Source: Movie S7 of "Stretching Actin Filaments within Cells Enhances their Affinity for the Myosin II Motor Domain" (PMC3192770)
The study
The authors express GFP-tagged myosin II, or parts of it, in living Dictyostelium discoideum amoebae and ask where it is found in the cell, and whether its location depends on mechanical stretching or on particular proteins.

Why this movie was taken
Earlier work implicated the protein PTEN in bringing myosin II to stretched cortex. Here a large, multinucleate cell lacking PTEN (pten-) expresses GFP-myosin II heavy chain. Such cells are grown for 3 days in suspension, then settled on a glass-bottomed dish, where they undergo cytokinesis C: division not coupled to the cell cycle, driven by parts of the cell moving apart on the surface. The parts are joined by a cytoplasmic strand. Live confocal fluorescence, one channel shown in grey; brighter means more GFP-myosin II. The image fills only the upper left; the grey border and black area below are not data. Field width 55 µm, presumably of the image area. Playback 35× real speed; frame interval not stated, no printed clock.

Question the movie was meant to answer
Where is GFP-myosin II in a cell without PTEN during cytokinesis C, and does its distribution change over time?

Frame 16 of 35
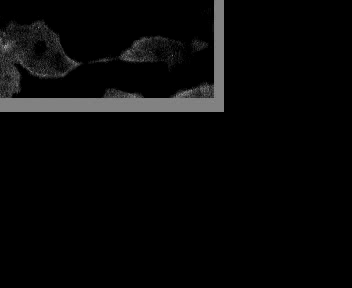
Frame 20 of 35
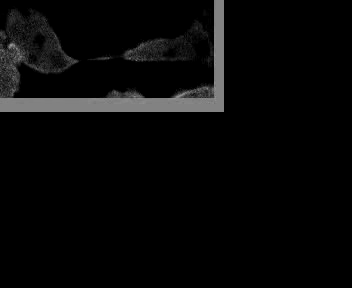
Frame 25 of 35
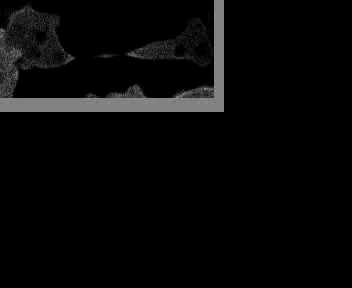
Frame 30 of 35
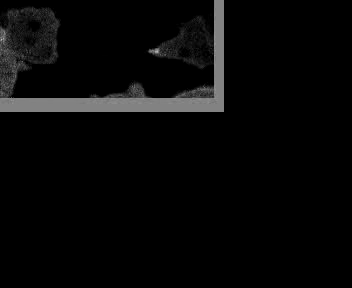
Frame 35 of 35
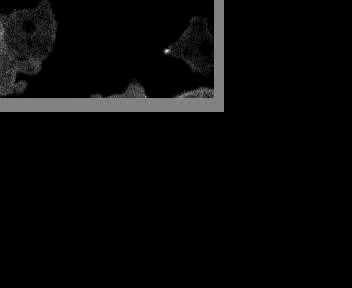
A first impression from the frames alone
Myosin II peak brightness jumps as tension is lost, without PTEN. Seen: within the one interval in which the bridge breaks, the smaller lobe's rear springs back, rounds up and becomes the brightest point in the movie. My earlier measurements put the rise at about twofold, with no rise in the total signal of lobe plus remnant. Known: myosin II is usually described as gathering on stretched or loaded Dictyostelium cortex. Inference: a rise on unloading fits poorly with stretch sensing alone. Collapsing cortex probably compacts myosin already bound to actin. Fast recruitment from the lobe's own cytoplasm, an internal pressure pulse or a change in cell height remain possible.

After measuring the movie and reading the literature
Myosin cap brightens as one bridge snaps
In one amoeba lacking PTEN, when the thread joining its two halves broke, one of the two recoiling ends nearly doubled its peak myosin brightness within one frame, possibly just because myosin already there was squeezed into a smaller space.

The cause of this brightening cannot be tested in this movie: there is one cell, one rupture, one colour and one optical slice, with no volume, membrane or actin marker and no wild-type control.

What is seen is clear. Dictyostelium cells can divide by pulling themselves apart until the joining thread snaps. Here, between frames 26 and 27, the tapered rear of the smaller part springs forward by roughly 5 µm, rounds up and forms a bright myosin II cap. Its local maximum goes from 72 to 139, after a slow climb from 57. The step is about twelve times the usual frame-to-frame scatter. A neighbouring cell does not change and nothing in the data area is saturated. The cap is the brightest point of this cell, not of the movie.

It happens at 1 of 2 ends. The larger part's tip also recoils, but its peak stays at 85 and it flattens. Loss of load alone is therefore not enough to produce the step.

The signal budget does not require new myosin. Total signal falls 6.5%, and the front of the lobe is not depleted. Behind a vacuole used as a landmark, signal falls 3% while area shrinks 12%. Enough material lay in the strand and cone to make the cap. I therefore favour compaction of a collapsing rear, at about 60%. Against it, average density behind the vacuole rises only 10%, so crowding must be very local; a thin tip thickening in the slice may contribute. The cap later keeps its peak but loses 31% of its signal, which argues against stable retention.

Other movies help little. In S5, a wild-type cell withdrawing from a pipette, a motor-domain probe at the tip rises from 1.2 to 4.2 times body while mCherry-actin rises from 0.78 to 1.34. This one event suggests that compaction may not be everything, but a cruder measure gave a smaller rise. In S4, made with myosin II-null cells, a retracting end is bright but was already saturated before it retracted, and another stump forms no cap. S4 neither supports nor excludes the step.

The nearest paper is the source itself. It reports GFP-myosin II on pten- strands and the motor-domain probe on retracting cortex, but in the passages and figures opened it does not describe this step at rupture. Ten minus one searches found no report of it in openly licensed papers. What is left as new is small: the timing and size of one myosin II brightening at one end of one broken bridge. Two-colour, multi-plane imaging at sub-second intervals would be needed to go further.

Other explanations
1. Optical or height geometry as the main cause (about 20%). For: one confocal slice, and a thin tip that rounds up. Against: the cap is about five times body intensity (165 versus 30, 3x3), more than cytoplasm filling the slice would give. Not separately tested.
2. Local fast recruitment or rebinding (about 15%). For: in S5 (1 of 1 event) GFP-S1 at a withdrawing tip rises from 1.20 to 4.22 times body while mCherry-actin rises 0.78 to 1.34 (frames 36-45), so a myosin probe can rise more than actin. This goes against pure compaction. Limits: wild type, motor-domain probe, large soluble actin pool, about ten frames. In S7 no import from ahead of the vacuole is seen, but exchange within the rear is not excluded.
3. Myosin-driven contraction or another cause such as a pressure pulse (about 5%). Not testable here; S4 does not decide it because its end was saturated before retraction.
4. Display, bleaching or repeated-frame artefact: not supported.

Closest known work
Nearest: PMC3192770 (source, opened). Same: GFP-myosin II on pten- strands, and the motor-domain probe on retracting cortex. Left as new: the size and timing of a full-length myosin II brightening at one end of one rupture.
PMC12849310 (opened, passages): states that myosin II lies at the rear and retracts it in Dictyostelium; no bridge rupture in the passages read.
PMC9895069 (opened, passages): laser wounds speed furrowing; nothing on severed ends in the passages read.
PMC5735089 (opened, passages): thread abscission needs adhesion; nothing on a myosin jump in the passages read.
PMC6863396 (opened, passages): low membrane tension at mammalian cell rears activates RhoA contractility through caveolae; precedent for contractility with low tension, different cells and mechanism.
PMC9037949 (abstract opening only): myosin II clusters and cortex rupture in blebbing.

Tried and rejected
Gain change, saturation, bleaching, repeated frames: not supported. Rise completed before the break: rejected; only 57 -> 72 came before. Net signal gain: not found. Thresholded excess rises 1.5x, which taken alone favours recruitment, but thresholds also reward compaction, so it was not used. Vacuole tracks in checks failed or switched holes; replaced in a check. S5 ratios in a check used an unregistered panel offset and a regional average and gave a smaller GFP rise (0.87 to 1.5) with no rise in actin; replaced in a check by a registered peak measure, so the size of the S5 rise depends on the method. S4 ratios are saturated and its gain varies; 2.3-2.9 times own body before retraction, 3.9 in frame 58, then 2.9, so my earlier use of S4 as evidence of capping without myosin II is withdrawn.

